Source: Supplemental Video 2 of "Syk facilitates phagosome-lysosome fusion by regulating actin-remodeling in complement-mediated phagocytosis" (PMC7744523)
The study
The authors use human leukaemia HL60 cells differentiated into macrophage-like cells with vitamin D3 and TPA, and CRISPR/Cas9 clones lacking the tyrosine kinase Syk, to study what happens to phagosomes after complement-mediated uptake of particles.

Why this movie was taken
It is the Syk-knockout half of a pair; Supplemental Video 1 shows parental cells. The frames carry no genotype label, so the genotype comes from the caption and file order. Living cells were given complement-opsonized Texas Red-labelled zymosan (yeast cell-wall particles) for 15 min, washed, and kept in medium with LysoTracker Green, a dye that marks acidic organelles such as lysosomes. Left panel: DIC (transmitted light). Right panel: LysoTracker (green). The Texas Red channel is not shown as a separate panel. Confocal images about every 30 s, from 35 to 75 min after adding zymosan; the printed clock runs from 0 to 40 min. Scale bar 10 µm.

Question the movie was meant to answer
In cells without Syk, how do LysoTracker-marked organelles behave in relation to the phagosomes over time?

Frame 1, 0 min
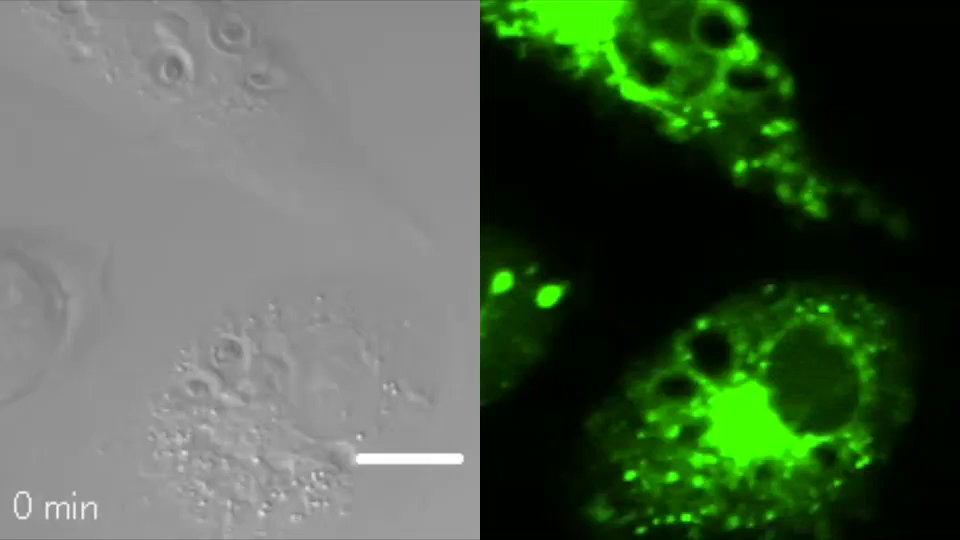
These are macrophage-like cells about 35 min after meeting complement-coated zymosan. Normally, complement receptors such as CR3 bind the iC3b-coated particle and the membrane closes around it as a phagosome. In macrophages generally, the phagosome then matures: vesicles travelling on microtubules dock and fuse with it, delivering proton pumps and hydrolases that acidify and digest the cargo. Syk relays signals from several phagocytic receptors; here its absence, known from the caption, tests whether acidic organelles still engage phagosomes after uptake.

Uptake has evidently happened: two cells hold round, particle-like bodies in DIC that match dark holes in the LysoTracker signal, though without Texas Red their identity as zymosan is inferred. The cells still maintain acidic compartments. LysoTracker fills a dense cluster beside the lower cell's nucleus, probably around the microtubule-organizing centre, and marks scattered puncta out to the periphery; the upper cell has a similar mass, cut by the edge of view, on the side of its phagosomes away from its tapering end. Some acidic organelles already lie against phagosomes, especially in the upper cell, but the phagosome interiors are dark. That suggests little acidification or fusion so far. Dye exclusion by the particle is an unlikely reason, because in the companion movie of parental cells a phagosome that starts dark fills with LysoTracker within about 4 min. Contact alone does not show fusion, so the coming frames must reveal whether organelles linger, form rims or move past.

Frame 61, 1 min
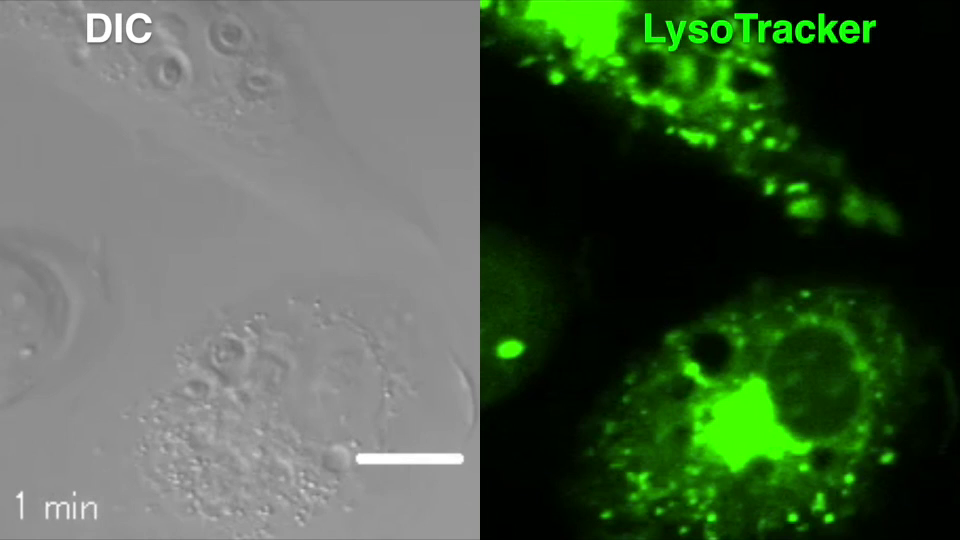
Without Syk, these cells still move their acidic organelles briskly, so a general transport arrest looks unlikely. Within a minute the peripheral LysoTracker puncta rearrange in both phagosome-bearing cells, while the dense cluster beside the lower cell's nucleus stays put, as expected if a pericentrosomal pool exchanges with vesicles moving on microtubules. Next to the upper cell's phagosomes, a continuous acidic band gives way to separate bodies, which could be fission of a tubule, dispersal of clustered lysosomes or movement out of the optical section.

Phagosomes shift far less than these vesicles. The lower cell's larger phagosome stays dark inside, with acidic organelles near its edge but no complete bright rim. Its smaller neighbour's dark hole becomes less distinct while the DIC body remains, and a bright organelle now lies between the two. That shows proximity, not delivery. With images 30 s apart, individual vesicles cannot be followed securely, so whether contacts last remains open.

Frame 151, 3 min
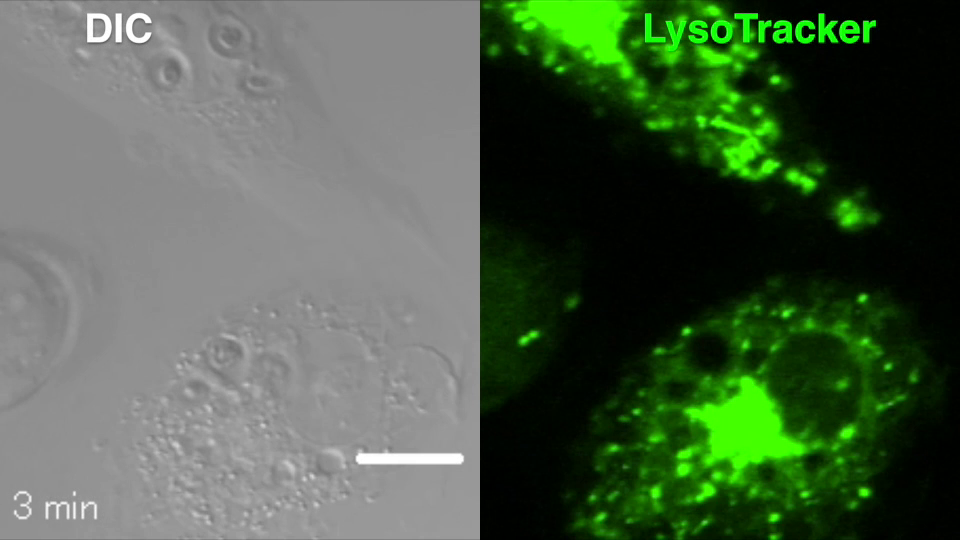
Acidic organelles in the upper cell regroup between its phagosomes and its tapering end. Separate puncta spread along this extension give way to a denser cluster, with a line of signal about 3–4 µm long, while the group at the tip becomes more compact. Microtubule motors probably drive this movement. The line could be a tubular lysosome, common in activated macrophages, or several vesicles aligned on one track. The phagosomes stay nearly still, so the organelles are gathering near them rather than around them.

In the lower cell, the bright organelle between the two phagosomes is gone within about a minute, so that contact was probably brief, unless it left the optical section. The larger phagosome gains a faint, partial rim that weakens again, and its interior stays dark. This shows no stable accumulation there, but cannot exclude transient fusion. Its smaller neighbour's dark hole is visible again, so the earlier fading was probably a change of focus or overlap, not acidification.

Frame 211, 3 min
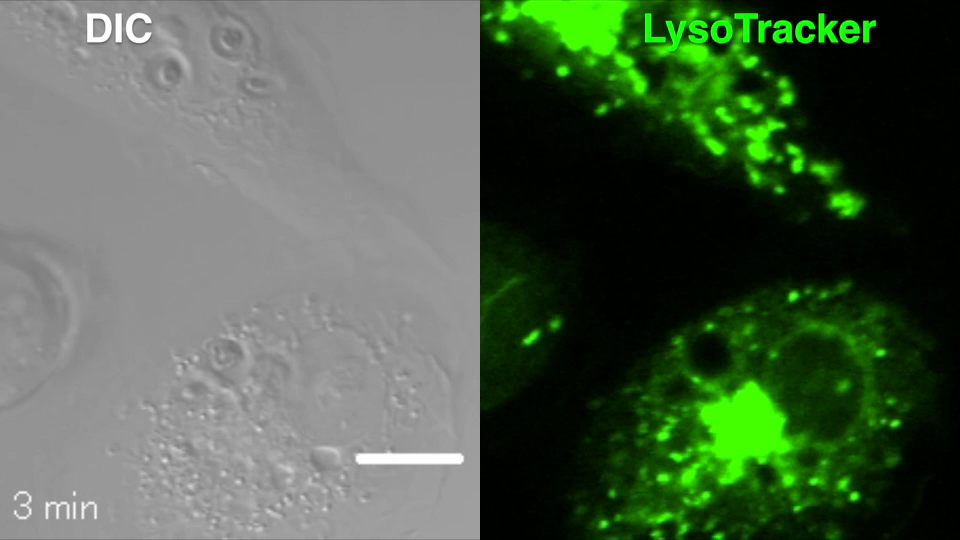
The upper cell's acidic organelles disperse again within a single imaging step of about 30 s, so the gathering near its phagosomes was short-lived. The line of signal is gone and the dense cluster has broken into separate rounded and short, elongated bodies. This weakens the idea of a stable tubular lysosome: vesicles briefly aligned on a track would explain it, as would a tubule that fragmented or left the optical section. A few bodies now sit along the outer side of one dark phagosome, but they form an arc rather than a closed rim.

In the lower cell, the cluster beside the nucleus becomes more compact as its side projections disappear, perhaps through inward, dynein-driven transport or a slight focus change. Peripheral puncta now line the cell margin above the nucleus. The larger phagosome stays in place and dark inside, with only scattered organelles at its edge. So without Syk, vesicle traffic continues, but no lasting accumulation or delivery is visible here yet.

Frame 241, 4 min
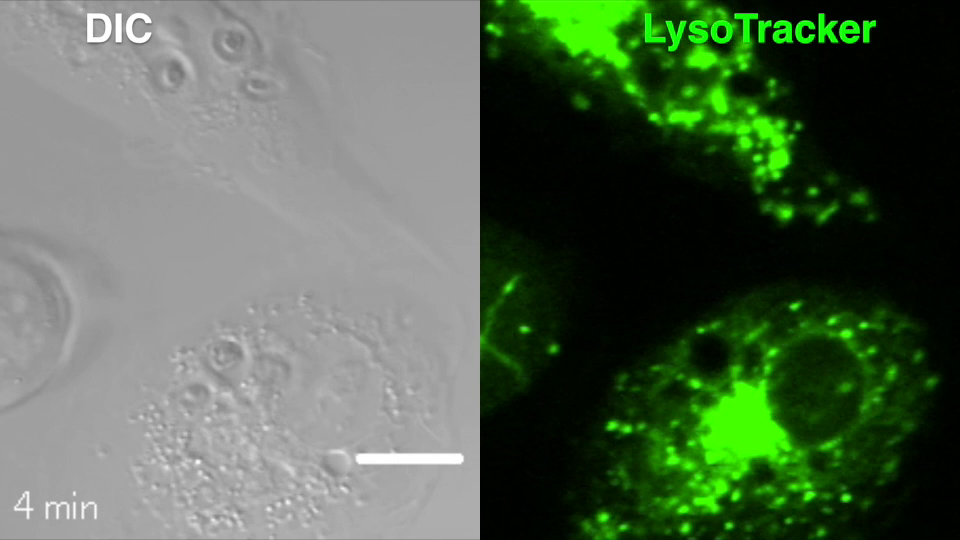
The upper cell's acidic organelles concentrate again between its phagosomes and its tapering end, while the tip loses much of its signal. The compact tip group first stretches into elongated bodies, then leaves only small, dim puncta as the denser cluster settles closer to the phagosomes. Net inward transport, probably dynein-driven, would explain this, though some vesicles may have left the optical section. Since this region gathered and dispersed earlier, the cell appears to be reshuffling a mobile pool rather than steadily recruiting it to the phagosomes.

One bright organelle lies between two of these phagosomes in two successive images, so proximity can last about 30 s, but neither phagosome gains a closed rim or a bright interior. The lower cell's larger phagosome also stays dark, while puncta rearrange around the nucleus.

In the neighbouring, weakly stained cell, thin acidic lines persist and lengthen to about 6 µm. They are probably lysosomal tubules, suggesting that lysosome tubulation can occur without Syk.

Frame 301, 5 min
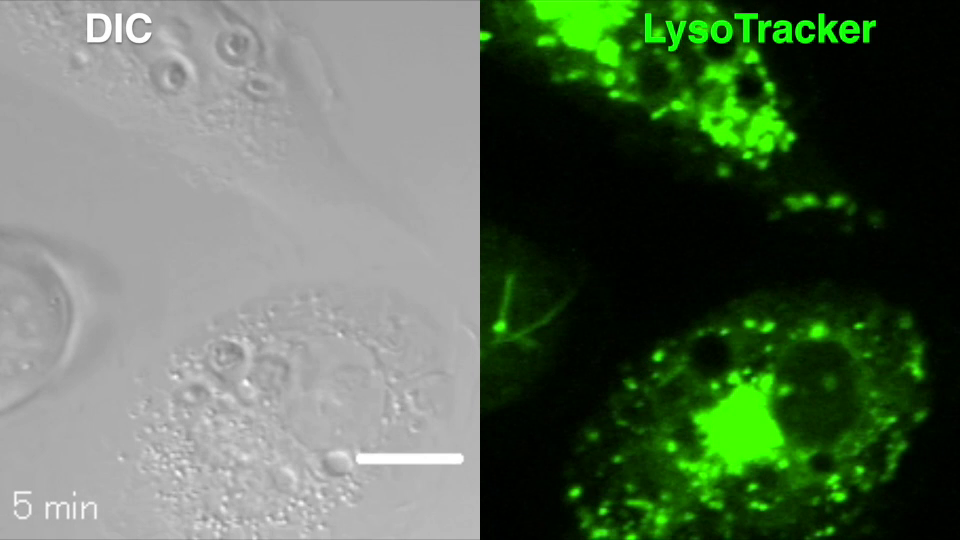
The upper cell now holds its acidic organelles together and carries them closer to a phagosome. The cluster on the tip side first compacts into thick, merged-looking bodies, then shifts inward as a group, leaving a nearly empty gap before a short row of organelles still in the extension. Dynein-driven transport probably dominates, and unlike the earlier gathering this one survives several images. Acidic bodies now flank the nearest phagosome on several sides, the most complete surround so far. It is a patchy ring of separate organelles, however, and the interior stays dark, so the frames show clustering and perhaps docking, not delivery.

The lower cell's larger phagosome gains no comparable surround, although puncta still shuffle along the cell margin. Association therefore differs between phagosomes even without Syk.

In the weakly stained neighbour, a straight acidic line of about 5 µm now joins a bright body, while a longer curved line of roughly 9 µm passes just beside it. A line attached to a bulb supports a tubule pulled out along a microtubule, though vesicles aligned on tracks remain possible.

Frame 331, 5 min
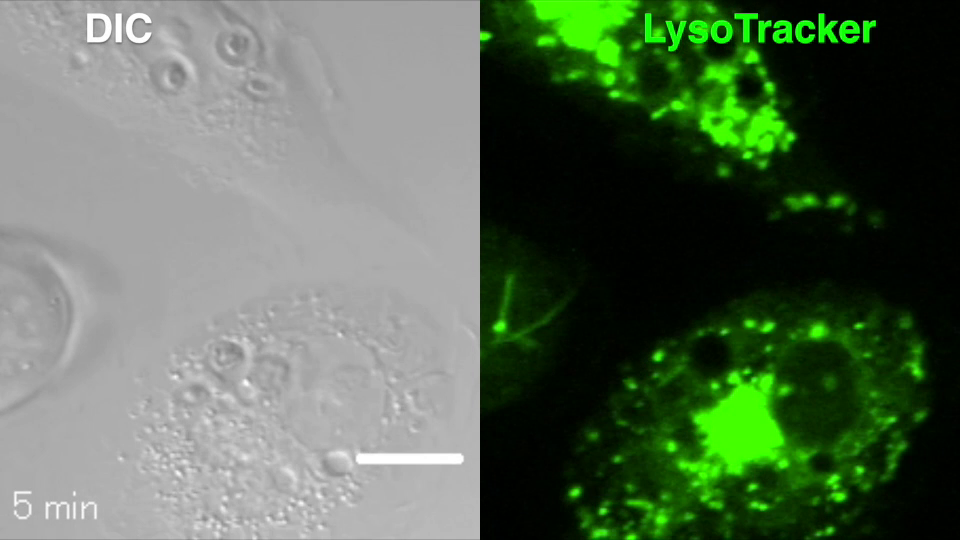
The system shows no change over this interval: every acidic organelle, tubule and phagosome keeps the same position and shape, even though peripheral vesicles rearranged in earlier 30 s steps. This is probably the same time point shown twice rather than a pause in transport, so it cannot count as evidence that the patchy surround on the upper cell's phagosome is stable.

In the weakly stained neighbour, the curved acidic line carries a short side branch, which could be a second tubule or a crossing track. The bulb with its attached thin process still fits a lysosome being drawn into a tubule, probably by kinesin along a microtubule.

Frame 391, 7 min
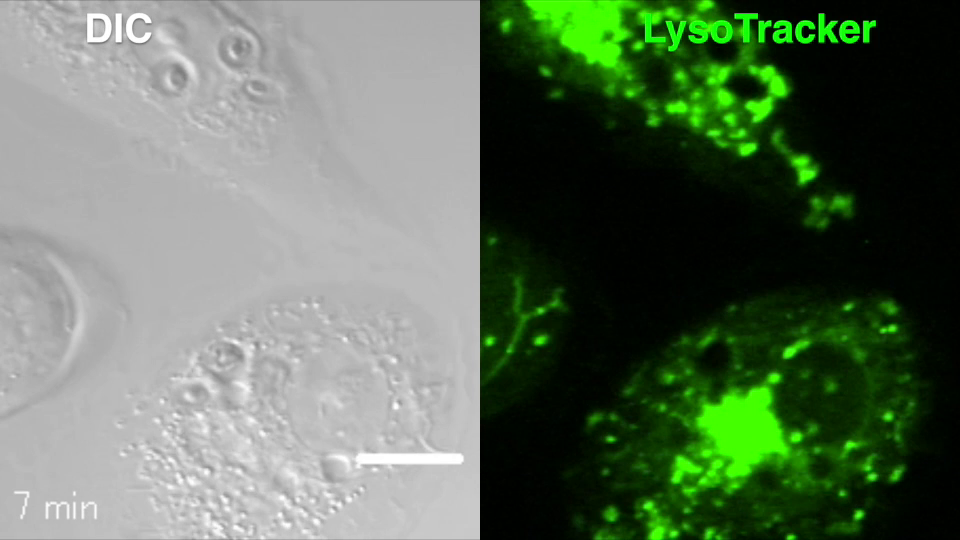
The upper cell now collects acidic organelles around one phagosome more tightly than before, so losing Syk does not prevent close association. The mass on the tip side of its smallest visible phagosome breaks up over about 1.5 min, while thick bodies come to line most of the phagosome's edge in a nearly closed but uneven ring. This surround strengthens over successive images, which favours tethering or docking over chance passage. The interior stays dark, so fusion and delivery remain unproven, and the neighbouring phagosome gains no such ring.

Transport also continues toward the tip: the row in the extension clumps, then spreads into a chain that partly bridges the earlier gap, probably through opposing kinesin and dynein pulls. The lower cell's larger phagosome remains dark and unringed.

In the weakly stained neighbour, the separate lines become a branched network with a stem of roughly 10 µm. That supports dynamic lysosomal tubules, although vesicles aligned on crossing tracks are still possible.

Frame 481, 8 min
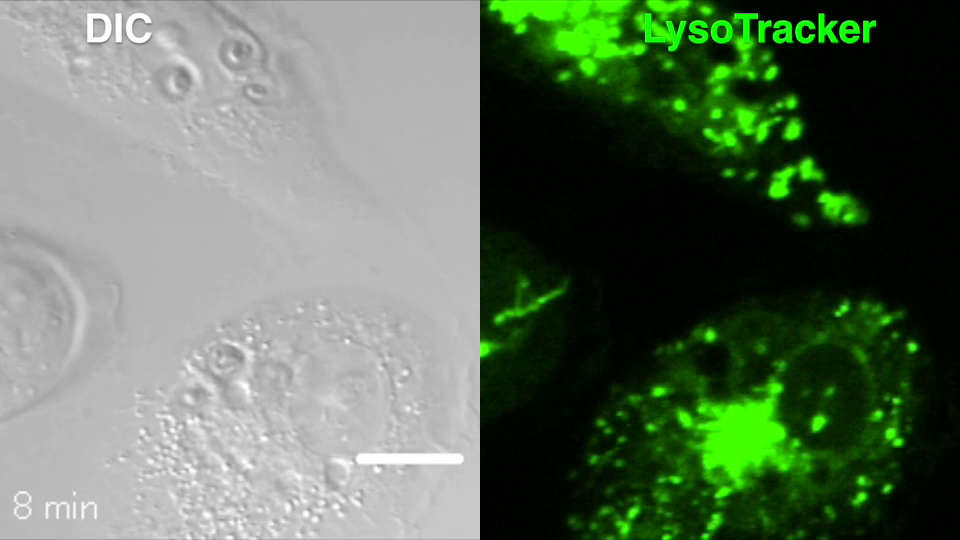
The upper cell loses the acidic surround on its smallest visible phagosome, so the association that had been tightening proves reversible. The thick bodies lining the phagosome first separate, then much of the tip-facing and outer edge is left open, while the interior stays dark. This weakens my earlier preference for stable tethering. Loose docking or crowding fits better, although brief "kiss-and-run" fusion, or organelles leaving the optical section, remains possible.

As the ring opens, organelles spread toward the tip and largely fill the gap in the extension. Outward, probably kinesin-driven, transport would explain this, and it again suggests one mobile pool moving past the phagosomes. The lower cell's larger phagosome still has only scattered puncta at its edge.

In the weakly stained neighbour, the branched network becomes a line with a small loop, then a Y, then a nearly straight line with a short branch. Such remodelling favours flexible lysosomal tubules over vesicles aligned on fixed tracks.

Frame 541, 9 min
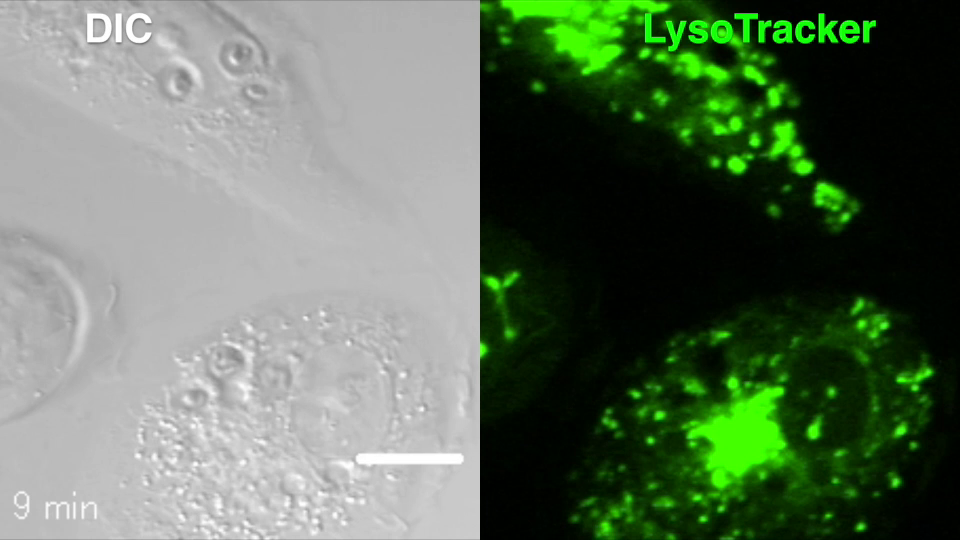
The upper cell's acidic organelles remain a mobile pool, and the phagosome that lost its surround does not regain it. Organelles in the extension first line up along one margin, making an almost continuous chain from beside the phagosome to the tip. About 30 s later the chain breaks, leaving a compact tip group and a separate group nearer the phagosome. A shared microtubule track with opposing motor pulls would explain this. A few bodies still touch the phagosome, including one along its edge away from the tip, but its interior stays dark, so passing contact still fits better than lasting docking.

In the lower cell, puncta regroup into small clumps along the margin beyond the nucleus, while the larger phagosome stays unringed and dark.

In the weakly stained neighbour, the long line of about 7 µm gives way to a short Y with bulbous ends and a stem of roughly 5 µm. Tubule retraction or re-extension along another track could produce this, as could tilting out of the optical section.

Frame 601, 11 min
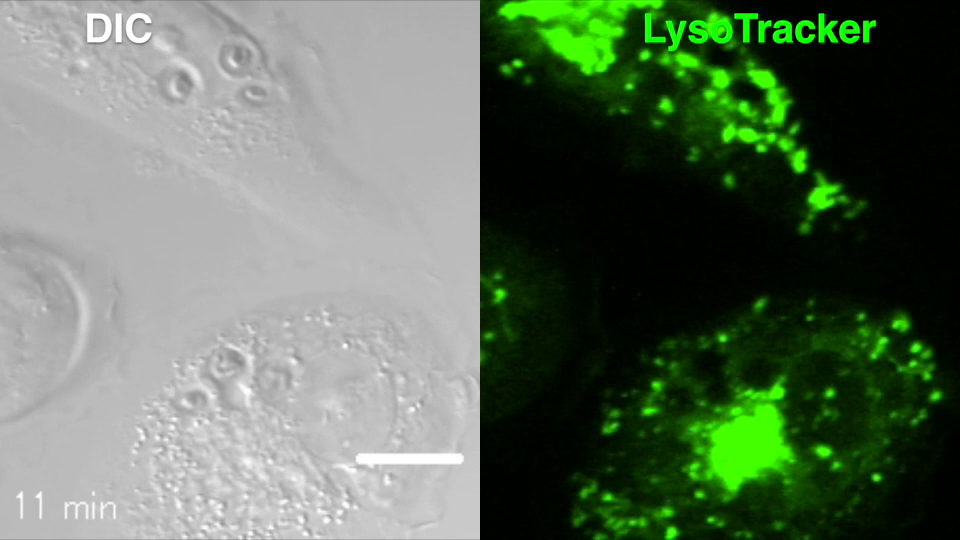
The upper cell's acidic organelles return to the phagosome that lost its surround: rounded bodies again line much of its outer and tip-facing edges, although gaps remain and the interior stays dark. Repeated loss and return suggests reversible contact within a mobile pool rather than progressive delivery, though brief fusion cannot be excluded. At the tip, the loose group condenses into a dense clump with short processes, probably clustered vesicles pulled along several microtubules, or short tubules extending from merged bodies.

In the lower cell, a third round DIC body beside the nucleus now matches a clear dark hole. The perinuclear cluster borders one side of it without forming a rim. The body was already there, blurred, in earlier DIC images and the nuclear outline fades in LysoTracker, so a focus shift has probably exposed this likely phagosome. The larger phagosome stays unringed.

In the weakly stained neighbour, the Y persists for one image, then its arms shorten into beads while a dimmer stem of about 4 µm remains. Retraction of the arms into the tubule would explain this, as would tilting out of focus.

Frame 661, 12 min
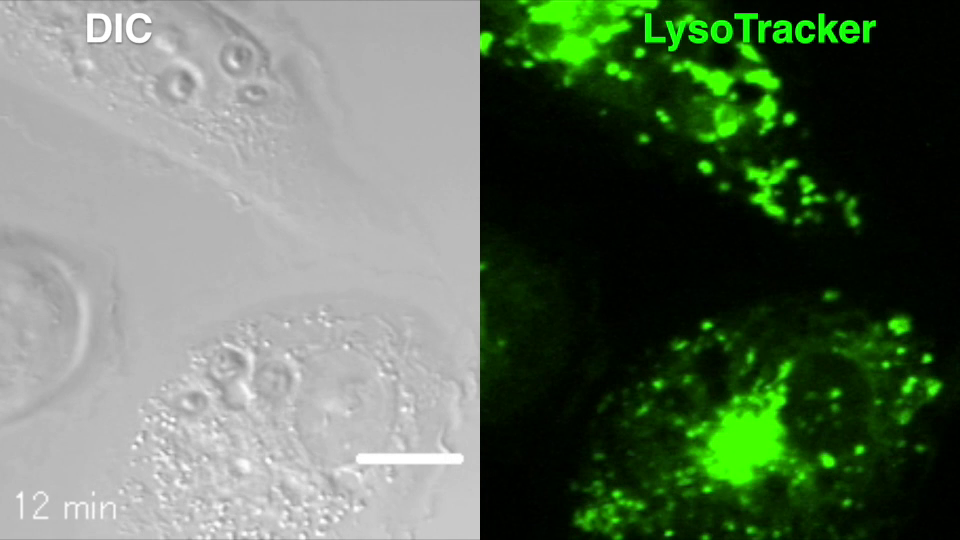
The upper cell keeps its acidic organelles engaged along much of one phagosome's edge, but reshuffles which ones lie there. Within about 30 s, organelles that had spread tipward gather into a thick column roughly 5 µm long on the phagosome's inner side. The column then breaks up, leaving a bright-edged, roughly 2 µm body just tipward. This could be a swollen vesicle after lysosome fusion, or vesicles curled together. Outer-edge bodies stay throughout, so some contacts may outlast passing traffic, yet the lumen remains dark. The tip clump draws inward as a row, then fragments into short pieces, consistent with opposing motor pulls.

In the lower cell, the perinuclear cluster extends toward the third likely phagosome and along the nucleus, and that phagosome's dark hole is partly obscured while its DIC body remains. Overlap or a focus change would explain this as readily as delivery. The larger phagosome stays unringed.

In the weakly stained neighbour, the acidic line persists with a bulb at one end but moves about 1 µm per image toward the edge of view, where only a dim segment is left. The tubule is therefore mostly leaving the field, so the loss of signal does not show fission or retraction.

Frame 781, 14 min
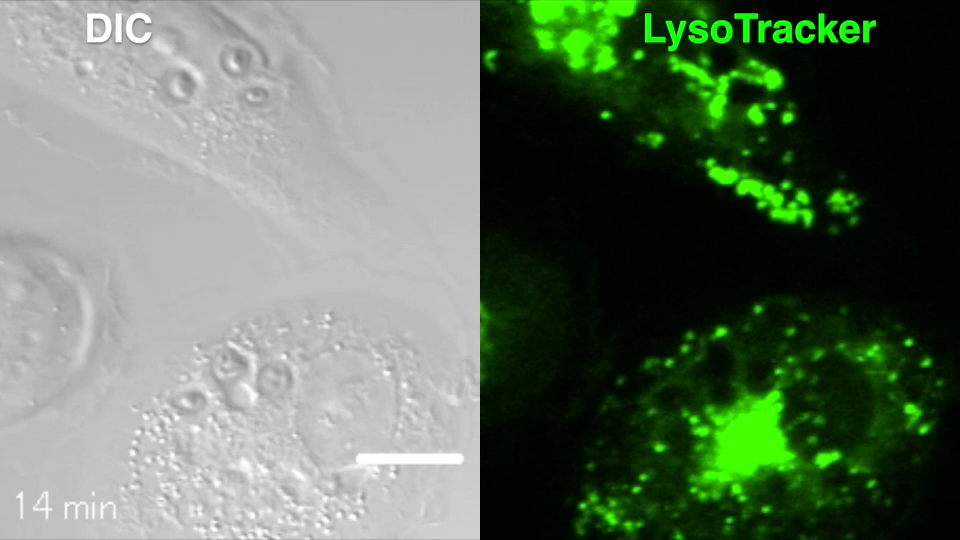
The upper cell surrounds the same phagosome with acidic organelles again, then partly releases it. Over about a minute, bodies along its inner edge and arcs on the far and outer sides join into a nearly closed, patchy ring. By 14 min the outer and tip-facing sides have opened again, while the inner column and a line along the far edge remain. The lumen stays dark throughout, so this second cycle favours reversible docking over progressive delivery, although brief fusion could be missed. The bright-edged body tipward of it is gone by the next image, so transiently clustered vesicles now seem likelier than a fused, swollen lysosome.

In the extension, scattered pieces condense into a dense mass, then spread into a row of about 10 µm along the cell margin. A similar chain formed there earlier, which suggests a recurrent microtubule route with opposing motors.

In the lower cell, the third likely phagosome's dark hole is clearer again, arguing that overlap or focus had hidden it. The larger phagosome remains unringed.

